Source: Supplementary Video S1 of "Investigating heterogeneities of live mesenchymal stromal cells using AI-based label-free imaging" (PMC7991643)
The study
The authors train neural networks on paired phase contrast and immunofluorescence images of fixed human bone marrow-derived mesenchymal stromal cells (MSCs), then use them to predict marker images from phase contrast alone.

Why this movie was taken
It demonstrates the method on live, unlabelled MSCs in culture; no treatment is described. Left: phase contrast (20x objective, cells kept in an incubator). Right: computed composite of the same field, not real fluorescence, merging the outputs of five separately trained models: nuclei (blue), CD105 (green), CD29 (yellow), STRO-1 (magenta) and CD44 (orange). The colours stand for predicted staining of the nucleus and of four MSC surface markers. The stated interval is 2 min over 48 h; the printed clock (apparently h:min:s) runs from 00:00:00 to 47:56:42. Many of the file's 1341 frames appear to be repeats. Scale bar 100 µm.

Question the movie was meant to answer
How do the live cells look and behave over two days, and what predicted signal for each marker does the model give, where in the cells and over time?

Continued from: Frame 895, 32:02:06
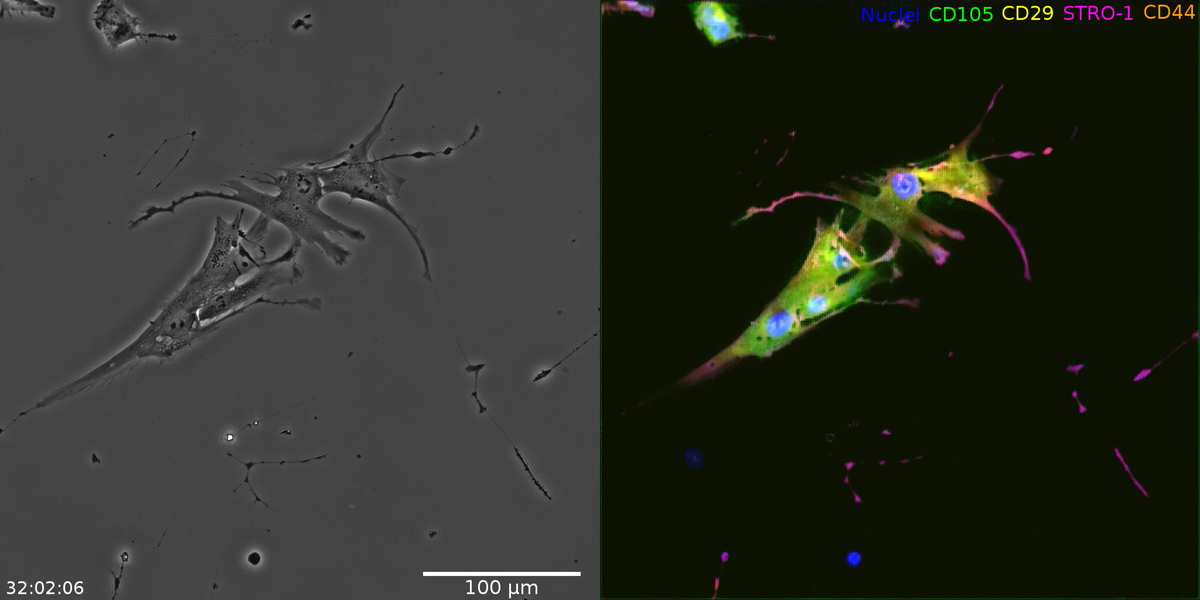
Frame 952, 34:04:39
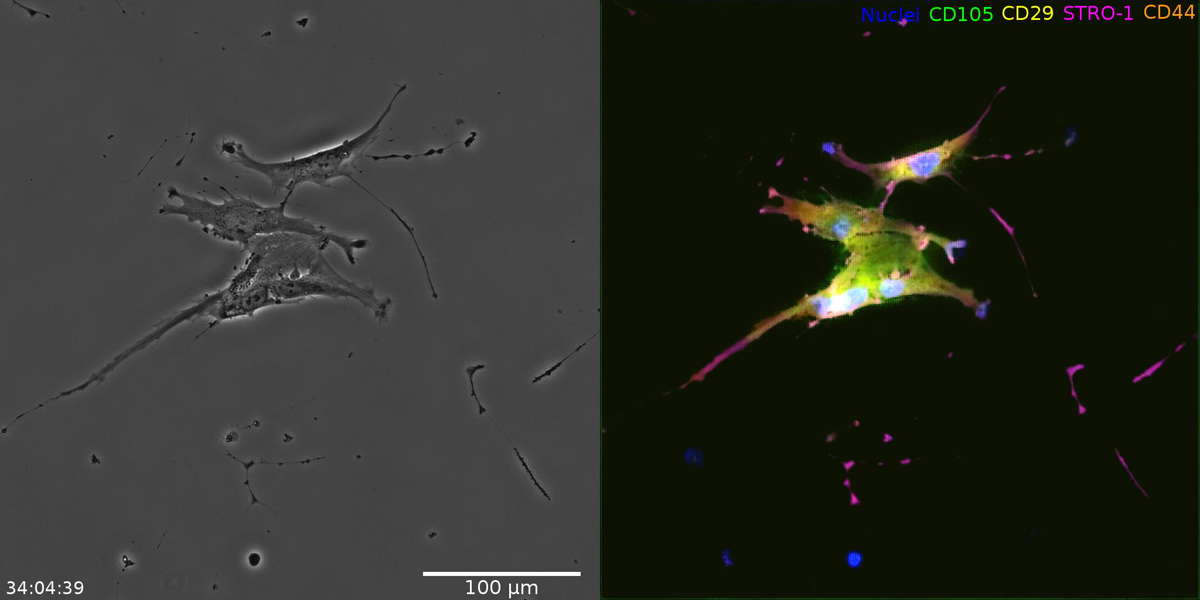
The cluster is loosening, so the gathering I described was temporary. The inner daughter pulls away from the tailed half until by 33:44 only a thin strand joins them, while its nucleus shifts about 50 µm toward its long arm, fastest between about 32:40 and 33:25. That arm then shortens and thickens, which suggests an anchored tip and actomyosin drawing the body toward it. The tailed half becomes a spindle, its side arm thinning into a beaded strand. Its nuclear patch returns by 32:21, confirming a missed nucleus rather than a lost one.

The edge-cell half slides along the lower cell at a steadier pace, its nucleus covering nearly 50 µm behind an advancing arm and a widening thin sheet. The lower cell withdraws the lobe that touched the inner daughter after 33:00. Contact therefore neither locks these cells together nor makes them all part at once.

The bodies of both field-edge sisters leave view by about 33:00, so their fates are unknown.

Predicted CD105, CD29 and nuclear signals saturate together where the lower pair compacts, and its patches vary between two and three, so they cannot be counted as nuclei.

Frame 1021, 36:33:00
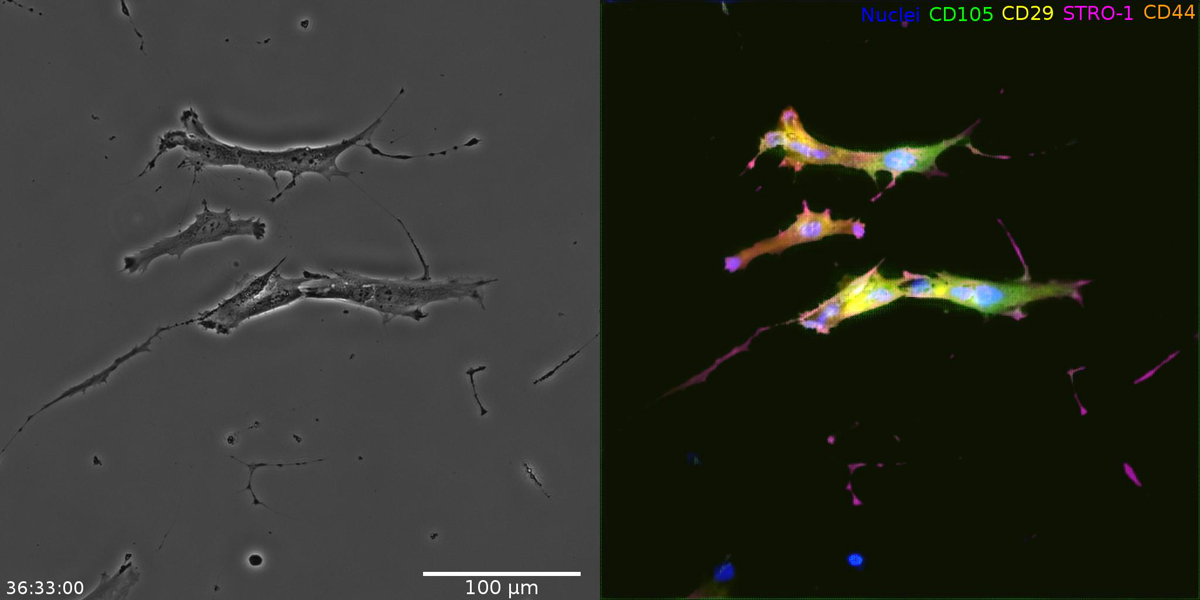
Two more cells divide. The inner daughter pulls in from a spread shape to a phase-bright ball by 34:30, is pinched into two lobes at 34:43 and shows two nuclear patches at 34:56, then respreads as a ruffled patch. Two cells are distinguishable by 36:07, with nuclei roughly 50 µm apart by 36:33. One crawls up against the tailed half so closely that their boundary is unclear; the other becomes a free spindle. The division comes about 16 h after its own birth, against about 12.5 h for its field-edge sibling.

In the lower pair, the cell with the long tail rounds by 35:35 while its tail thins to a beaded strand, is two-lobed at 35:48 and flattens against its neighbour by 36:13. If this is still the daughter born at 17:25, its cycle lasted about 18 h. Nuclear prediction fuses into one saturated patch over both lobes, so that channel alone would have missed the cleavage. Another cell enters the field below.

The inner daughter's respread products shift from CD105-rich to CD44-rich predictions within about 26 minutes, again too fast for expression.

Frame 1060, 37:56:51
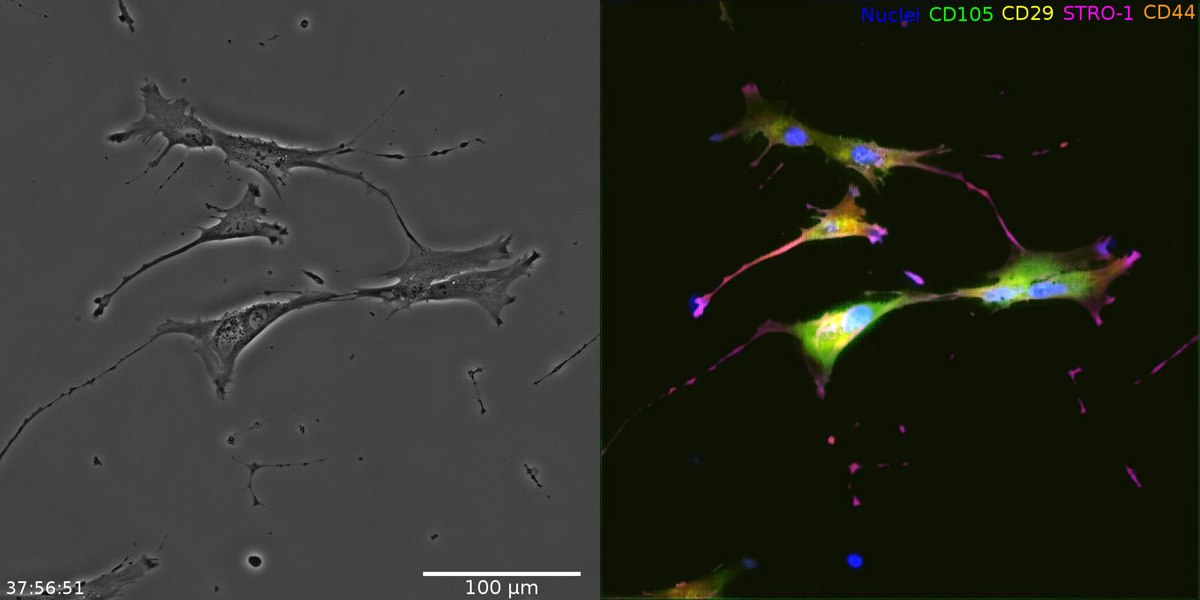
The lower group resolves into three cells, as expected from the long-tailed cell's division beside its neighbour. The cell nearest the long tail pulls its body away from the others, and the overlap narrows to a thin bridge between 36:58 and 37:31. It keeps one stable nuclear patch. The bodies beyond the bridge hold at least two patches, flanked in phase by a lengthwise seam that fits two apposed cells. After 37:43 the departing cell extends an arm onto the beaded strand left by its tail, again consistent with remnant guidance.

The tailed half's new process and the lower group's side arm meet along a faint thread, probably the line of the tailed half's own old tail, becoming a continuous strand by 37:43. Adhesion or overlap would explain this; a cytoplasmic connection is not shown. Its neighbouring daughter spreads a broad lamella outward from 37:18, so their boundary is clearer.

The free daughter extends its arm about 35 µm while the nucleus barely moves. As its body compacts, predicted CD29 and CD105 partly replace CD44, still following thickness.

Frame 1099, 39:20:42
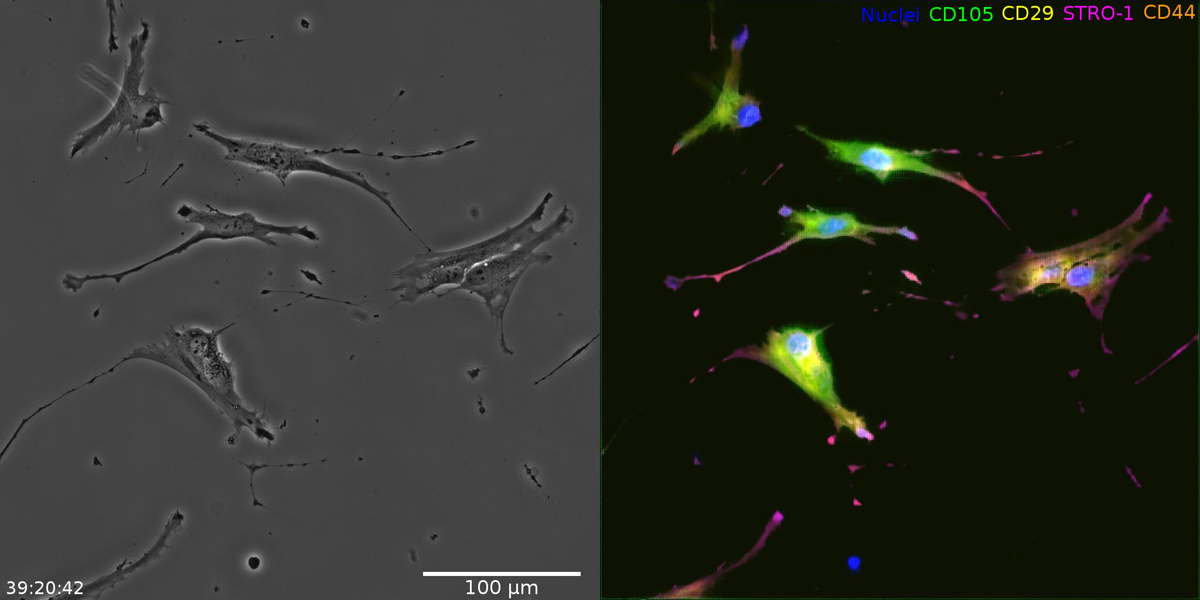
The group is dispersing: two contacts give way within about an hour, and each departing cell then moves away from its former neighbour. The bridge between the long-tailed cell and the lower pair snaps by 38:22, leaving a beaded strand. The freed cell withdraws that stump and sends a front roughly 40 µm in a new direction, away from both pair and tail, so the tail remnant did not fix its polarity. Tension and release probably reset its front, though contact repulsion could contribute. Its nuclear prediction jumps and briefly doubles, so I would not read a division.

The tailed half and its neighbouring daughter thin to threads by 38:54 and part by 39:07; the daughter's nucleus shifts about 30 µm as its lamella narrows into arms. The tailed half's process thins but still reaches the lower pair.

That pair keeps its bright seam and two patches while extending arms. It becomes CD44-rich in prediction as it spreads, while the free daughter turns CD105-rich as it narrows, again tracking shape.

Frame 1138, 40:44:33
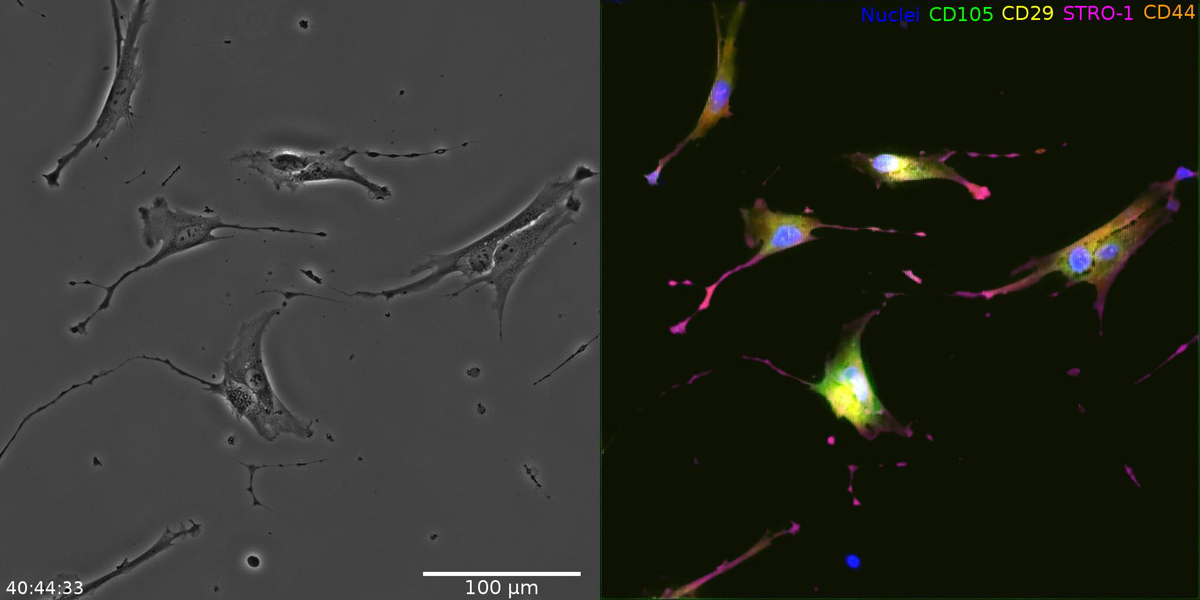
The tailed half divides, about 18 h after the cleavage that gave rise to it. It pulls its process off the lower pair by 39:46, is a phase-bright ball by 40:05 and is pinched into two lobes at 40:12, then respreads with two nuclear patches by 40:31. Losing adhesion, rounding and then splitting fits mitosis and cytokinesis. By 40:44 a bright seam lies between two apposed bodies, although only one nuclear patch is predicted, so the model probably misses the other.

The freed cell drops its tail by 39:46, regrows a thin process that rejoins the remnant and raises a second arm toward the broken bridge. The lower pair sends its own arm about 30 µm back along that bridge strand while its nuclei shift the other way. Old tracks therefore probably still guide new arms, even though the tail did not set the freed cell's earlier front.

The free daughter swaps ends: one arm thins to beads as a lamella spreads opposite, turning CD44-rich in prediction. Predicted markers saturate in the rounded cell, then recede, as in earlier roundings.

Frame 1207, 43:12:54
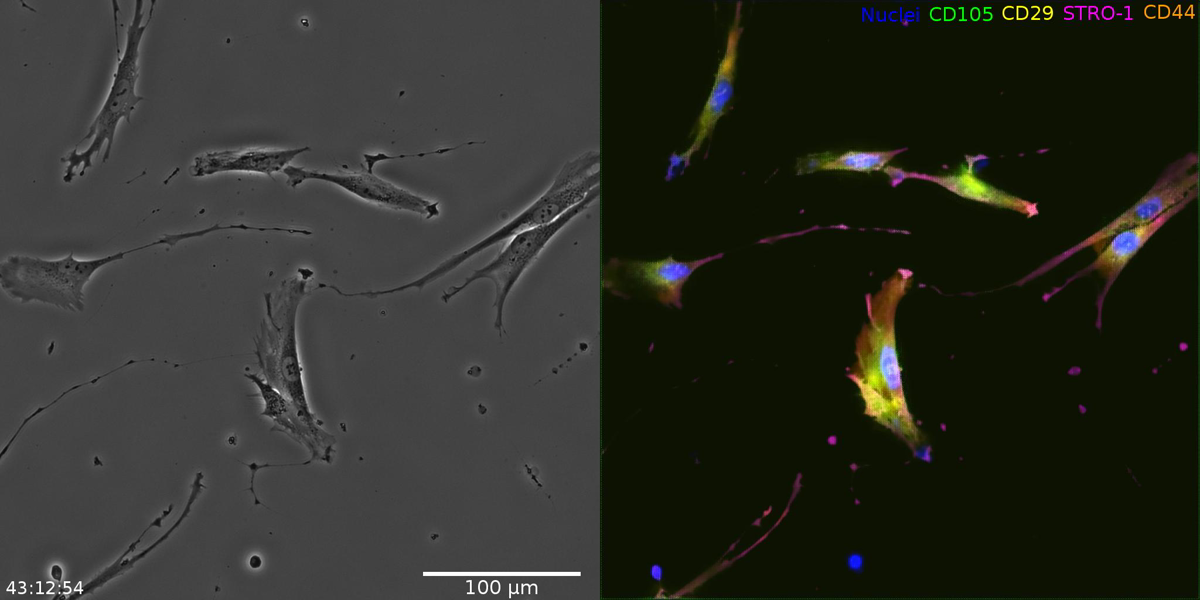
The tailed half's daughters pull apart slowly: they stretch into two bodies with two nuclear patches at 41:10, and by 43:12 only a narrow bridge joins two spindles. Each daughter probably pulls from its own adhesions. One lacks a nuclear prediction, most likely a missed nucleus.

The freed cell keeps one nucleus with clear nucleoli, and beside it a rounded mass packed with dark granules is set off by a bright lengthwise seam from about 42:08. No nucleus shows in that mass in phase and no rounding precedes it, so the second nuclear prediction there is probably an error. An organelle-rich lobe or an adhering anucleate piece would explain it, though a second cell with a hidden nucleus is not excluded. Its old tail breaks up, while the opposite arm broadens almost to the pair's tip.

The free daughter crawls behind a wide lamella. Its nucleus moves about 75 µm, mostly after 41:36, as the side arm disappears and the anchored rear is drawn out into a roughly 140 µm tail.

The lower pair's nuclei spread apart and shift outward, as expected of two cells. Predicted CD44 still favours flattened arms.

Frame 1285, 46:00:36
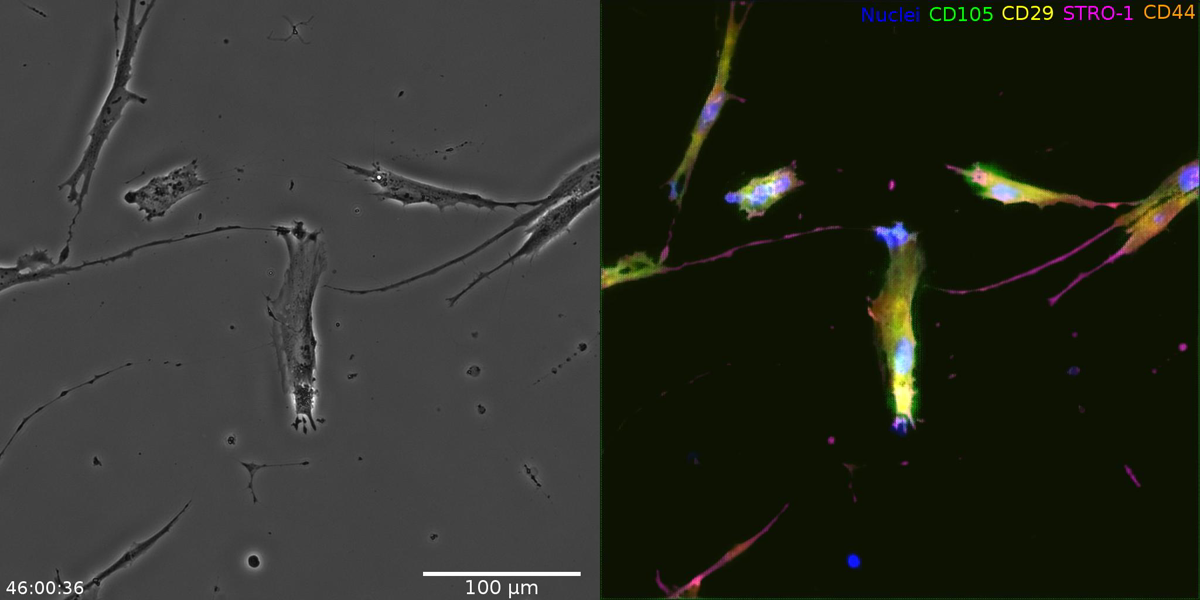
The tailed half's daughters are now independent. Their bridge breaks between 43:38 and 44:10, about 4 h after cleavage, and each has a nuclear patch, confirming the earlier missed nucleus. Their nuclei move from roughly 75 to 150 µm apart. One daughter crawls steadily and shortens as its tail retracts; the other keeps its nucleus nearly still while its arm grows about 35 µm to the lower pair, holding contact from 45:02.

The freed cell loses its seam as the granular mass slides behind the nucleus and becomes a compact, phase-bright rear. With one steady nucleus it behaves as a single cell with organelle-rich cytoplasm gathered at the back, although an attached anucleate piece cannot be ruled out. Its front advances about 30 µm to the end of the free daughter's tail, again probably remnant-guided, and widens into ruffles. Its rear process withdraws only after 45:34, presumably as adhesions yield.

The free daughter's nucleus leaves view while its tail stays anchored. The lower pair's nuclei shift outward about 30 µm, drawing their rear arms thinner.

Nuclear prediction floods the freed cell's ruffled tip, while CD105 and CD29 saturate in its compact rear, again following optics.

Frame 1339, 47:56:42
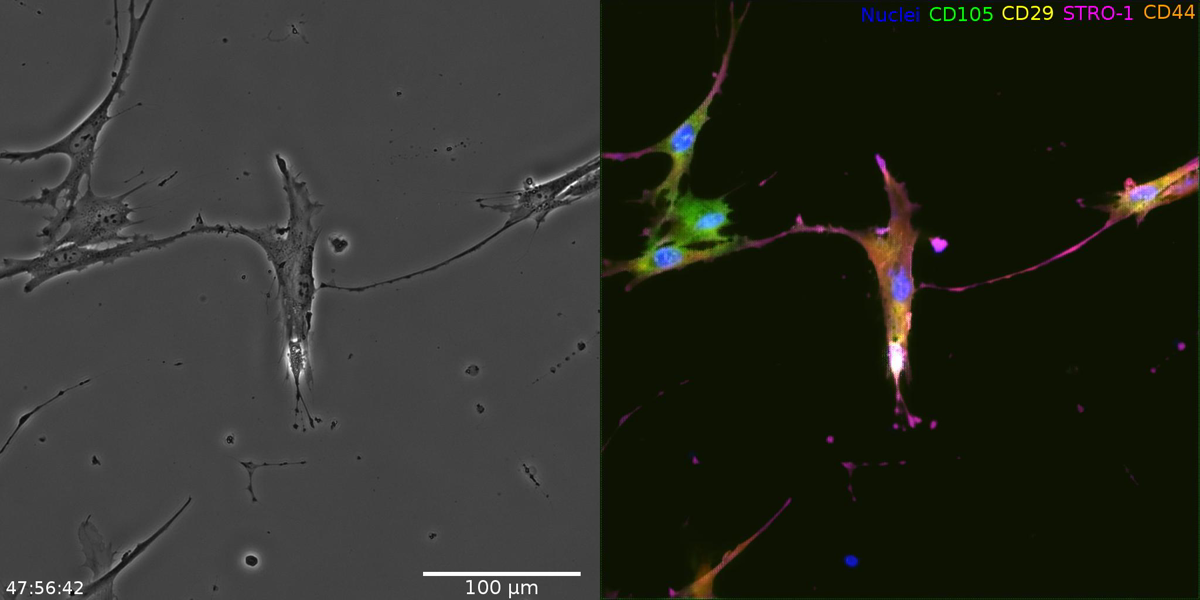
One cell of the lower pair divides at the field edge. From 46:07 it withdraws its arm, becomes a bright ball by 46:19 and two-lobed at 46:26, then flattens again against its neighbour by 46:45; overlap hides which of the pair it is.

The freed cell grips on two sides and pulls its body forward. Its ruffled front splits: one arm joins the free daughter's tail, the other extends about 40 µm beyond the old edge after 46:58. The nucleus then follows, about 45 µm in all, as the rear thins to retraction strands, a sequence expected of actomyosin contraction behind new adhesions.

The free daughter reverses, its nucleus re-entering by 46:19 as the tail thickens, so that anchor may have aided its return. The crawling daughter of the tailed half also turns back, spreading from 46:58 into a sheet that meets two cells. Its sibling draws its nucleus almost 90 µm toward the dividing pair, mostly after 46:58, suggesting a load-bearing contact. Junctions remain unproven.

A compact mass travels over 100 µm in 80 minutes without visible spreading, probably drifting, yet receives nuclear and STRO-1 predictions. The freed cell becomes CD44-rich, but the spreading daughter turns CD105-rich, so my flat-means-CD44 rule was too simple.

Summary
Sparse stromal cells crawl by extending arms and lamellae, gripping the substrate, drawing the nucleus forward and releasing the rear, probably through integrin adhesion and actomyosin contraction. Three cells mostly probed and remodelled their arms at first (0–9 h). The edge cell repeatedly reversed, so polarity was unstable.

From 17 h the cells proliferate. Every full rounding into a phase-bright ball ended in two lobes, eight divisions in all. The three founders divided within 4.5 h of each other: lower cell 17:25, upper cell about 19:00, edge cell 21:55. A second round followed in the field-edge daughter (31:30), the inner daughter (34:43), the long-tailed lower cell (35:48) and the tailed half (40:12), about 12.5, 16, 18 and 18 h after birth as far as identity can be followed. A cell of the lower pair divided at 46:26.

Cells left beaded strands, and new arms often reused them. They gathered by 32:02, were dispersed by 39:20 and partly regrouped by 47:56, so contact neither held nor consistently repelled them. At the end only about five or six nucleated cells were in view, because daughters had left across the field edges.

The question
The movie answers the behavioural part clearly for a few cells, showing crawling, rounding, division and transient contact (17:25, 32:02, 39:20, 47:56). It shows predicted signals clearly but cannot validate them, because no live stain is present. Nuclear prediction usually marks a plausible nucleus, yet it also labels club tips (00:00) and a stationary round object from 24:37 to 47:56, sometimes misses nuclei, and can merge two dividing lobes into one patch (35:48). Predicted CD105 and CD29 favour bodies, saturating when compact; CD44 often favours spread cells, with exceptions; STRO-1 favours thin arms and remnants. Swings within an hour follow shape and optics better than expression. Real marker changes therefore remain unanswered.

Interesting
Beaded remnants may act as a spatial memory. One branched strand lasts from 32:02 to 47:56, and arms regrow along other tracks (22:54–23:13, 37:43, 40:44). In other cells retraction fibres keep a memory of interphase shape through mitosis (PMC7614879). I am moderately confident in guidance; persistent polarity or matrix could explain it. Digesting or micropatterning tracks, with integrin and membrane labels, would test this.

The edge cell shed a motile fragment as it rounded for mitosis (21:49–24:37), probably an anucleate cytoplast, since both lobes of the division lay elsewhere; it later merged visually with the cells. Confidence is moderate, because a small nuclear patch appears later and refusion was not resolved. Live DNA and membrane dyes would test this.

Sisters took very different times to part after cleavage: minutes for the field-edge daughter (31:30–31:42), about 2.5 h for the upper cell, 4 h for the tailed half and 5 h for the edge cell, whose lobes first came back together. Confidence is high that separation time varies, low that traction between daughters sets it. Midbody and tubulin reporters, traction microscopy and softer substrates would test this.

